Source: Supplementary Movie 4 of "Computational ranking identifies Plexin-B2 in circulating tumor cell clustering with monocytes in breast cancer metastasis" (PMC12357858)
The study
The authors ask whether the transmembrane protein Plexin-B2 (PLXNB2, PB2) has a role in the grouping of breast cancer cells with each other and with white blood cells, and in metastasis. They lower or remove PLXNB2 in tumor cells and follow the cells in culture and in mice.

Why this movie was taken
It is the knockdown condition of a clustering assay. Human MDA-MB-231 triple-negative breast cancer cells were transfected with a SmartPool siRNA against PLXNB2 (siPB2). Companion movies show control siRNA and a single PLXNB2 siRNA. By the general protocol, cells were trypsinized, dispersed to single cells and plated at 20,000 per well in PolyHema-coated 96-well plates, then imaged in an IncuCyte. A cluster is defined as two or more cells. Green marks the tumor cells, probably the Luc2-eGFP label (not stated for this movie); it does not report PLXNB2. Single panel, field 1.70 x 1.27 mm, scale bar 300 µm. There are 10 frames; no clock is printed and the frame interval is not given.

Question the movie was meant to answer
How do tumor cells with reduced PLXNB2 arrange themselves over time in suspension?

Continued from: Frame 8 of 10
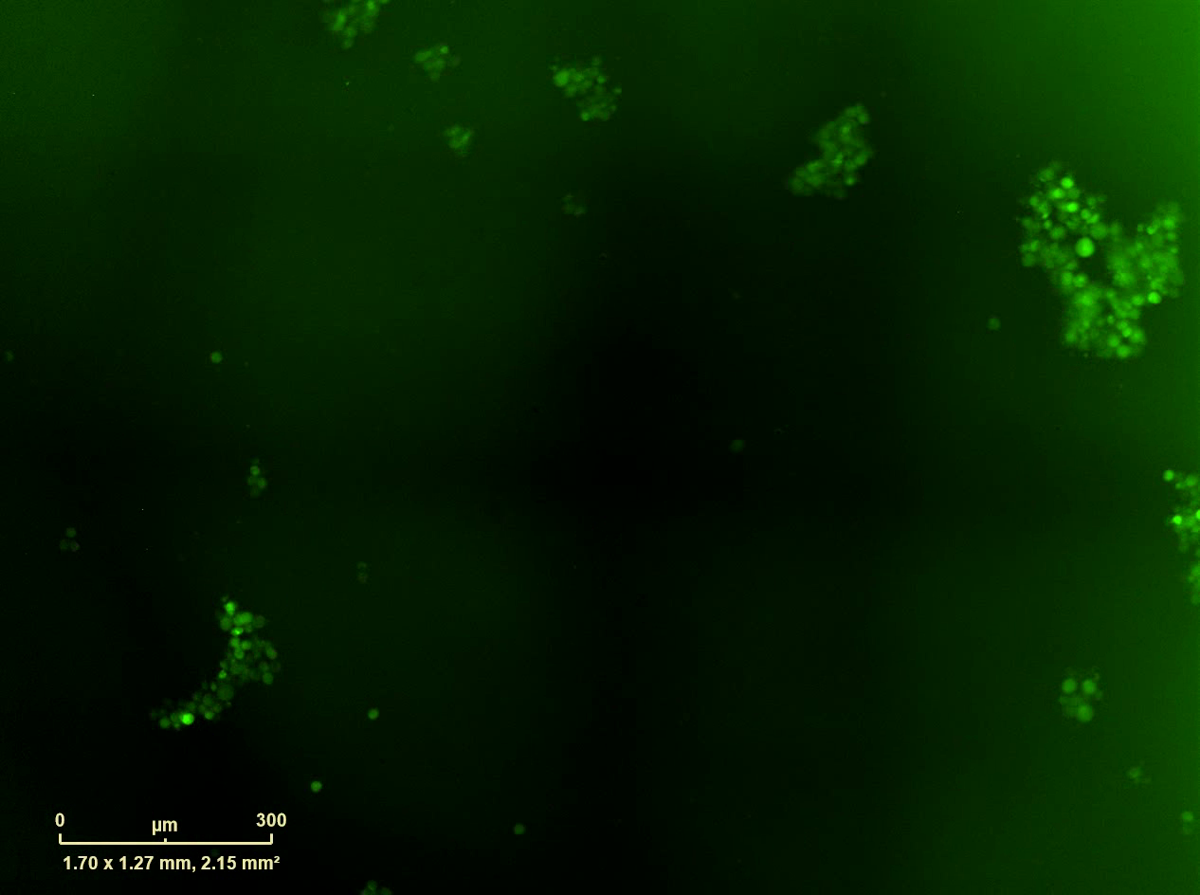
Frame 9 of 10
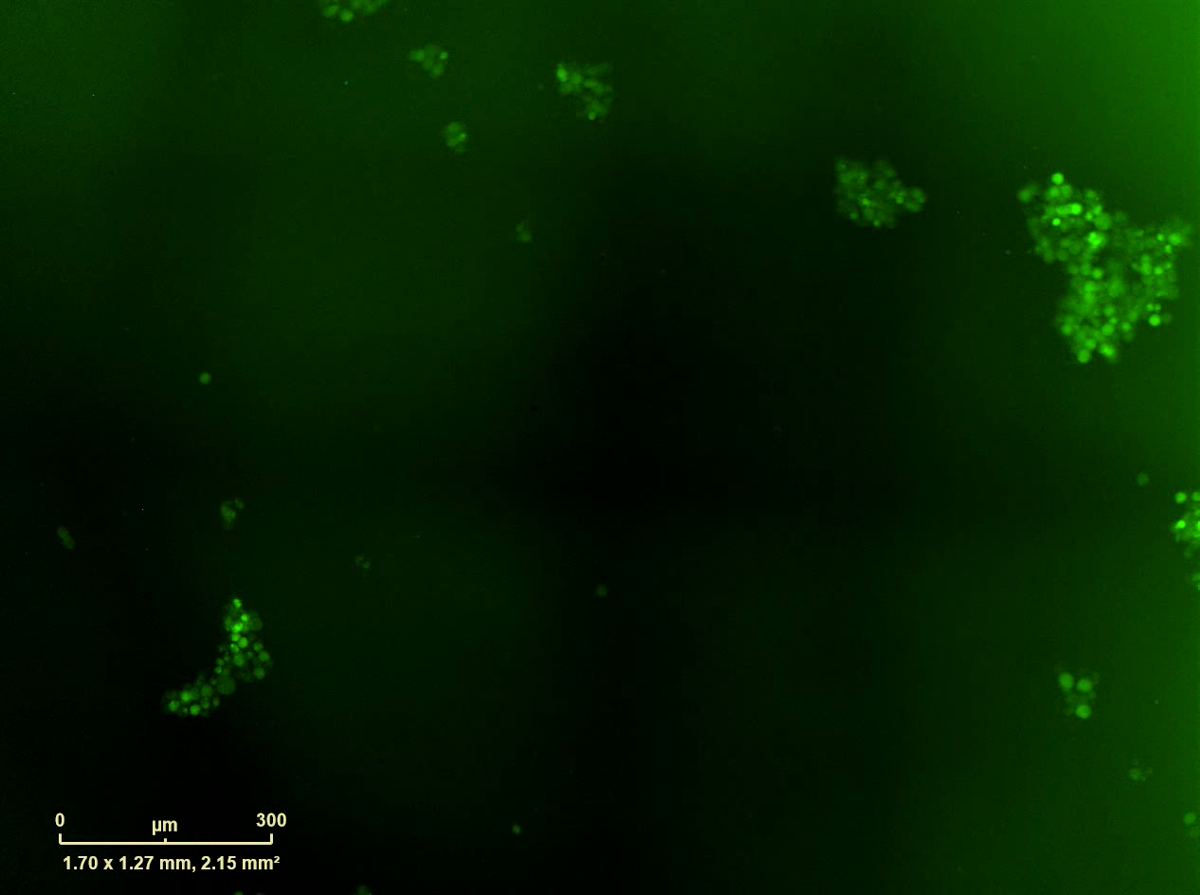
The knockdown aggregates are still rearranging inward: the large one has nearly filled the slit between its two large cells, and the upper-centre group has rounded up. In the large aggregate, cells now occupy most of that space, leaving only a small dim patch. Its overall span has barely changed, and its blunt lower end has narrowed again, so cells are shifting past one another more than the whole is shrinking. Neither large cell stands out any longer. The giant was already blurred among its neighbours, and close to where the bright one sat there is a smaller, irregular bright body, about 18 µm across against about 27 µm before. That cell may have been covered, turned, divided or begun to break up, or this may be another cell; its fate cannot be read here.

The upper-centre group has gone from a bent strip about 150 µm long to a patch roughly 125 by 95 µm with one small knob. Cortical tension across held contacts fits this, although turning in depth could mimic it. The group also drifted about 80 µm, narrowing its distance to the large aggregate without touching it. The lower-left column keeps its bend but has shortened from roughly 215 to 195 µm and thickened at its upper end, closing much of its waist. The lower-right clump remains loose, so reduced PLXNB2 accompanies uneven compaction, though this movie alone cannot show whether it causes it.

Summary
Cells denied a substrate can adhere mainly to one another, so grouping needs transport to bring cells together, adhesion to hold them, and tension or cell rearrangement to tighten the group. With no clock or frame interval, times are frame numbers only; frame 10 repeats frame 9. The knockdown cells began mostly as dispersed round singles (frame 1), touching about as often as chance would give. They gathered into chains and patches (frame 2), probably by passive drift, and by frame 3 formed lacy aggregates of up to many dozens of cells. The aggregates then bent and moved as units, which indicates adhesive contacts (frame 4), and grew partly by probable mergers, although some cells may have turned in from outside the field (frame 5). From frame 6 to frame 9 the largest folded its arms together, closed its gaps step by step and drew in its projections; the upper-centre group changed from an irregular strip to a rounder patch, and the lower-left column shortened. Adhesion and cortical tension fit this, though flow and tilting may contribute. Compaction stayed partial: outlines remained scalloped, and many cells round.

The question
Cells treated with siPB2 go from dispersed singles to a few irregular, multicellular aggregates that slowly tighten, with a few small clumps and singles left over. The movie answers the descriptive question partly. Frames 1 to 3 show assembly, frames 4 to 6 joining and folding, and frames 7 to 9 incomplete rounding. Reduced PLXNB2 therefore does not abolish clustering, assuming the knockdown worked, which the label cannot show. In the companion control-siRNA movie the two largest aggregates end near 90,000–105,000 µm², against roughly 35,000 µm² for the largest here, and about 11,000 µm² for the largest whole aggregate in view with the single PLXNB2 siRNA. This fits smaller clusters with less PLXNB2. However, these are single fields, and the cells in view roughly doubled by frame 3 in the control while falling by about a quarter here, so cell supply may explain part of the difference. Replicate wells, cluster counts and a protein measurement are needed. Drift across the field edge also makes cell loss an unreliable measure of capture.

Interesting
First, aggregates shorten and fill gaps while many cells stay round (frames 6 to 9). Adhesion may be strong enough to hold cells but too weak, relative to cortical tension, to flatten contacts. The large control aggregates are also lacy, with round cells, and the smallest single-siRNA ones are the most rounded, so partial compaction is not peculiar to the knockdown and may follow aggregate size. The shape change is fairly certain, the mechanism is not. Confocal imaging of contact angles in size-matched control and knockdown aggregates, with and without myosin inhibition, would test it.

Second, the middle of the field empties while groups persist nearer its edges (frames 3 to 9). The control and single-siRNA fields empty at their centres too, so convection or well shape probably helps set encounter rates, and clustering could partly reflect transport. I am confident of the clearing, not its cause. Whole-well imaging with inert beads would help.

Third, two unusually large cells, each about 27 µm across or slightly more, stay within the main aggregate for several frames, one from about frame 3 and the other clearly from frame 5, until neither stands out in frame 9. They might be polyploid and could act as broad adhesive hubs, but these are two cells and the idea is speculative. DNA staining, and comparing neighbour retention around large and ordinary cells, would test it.

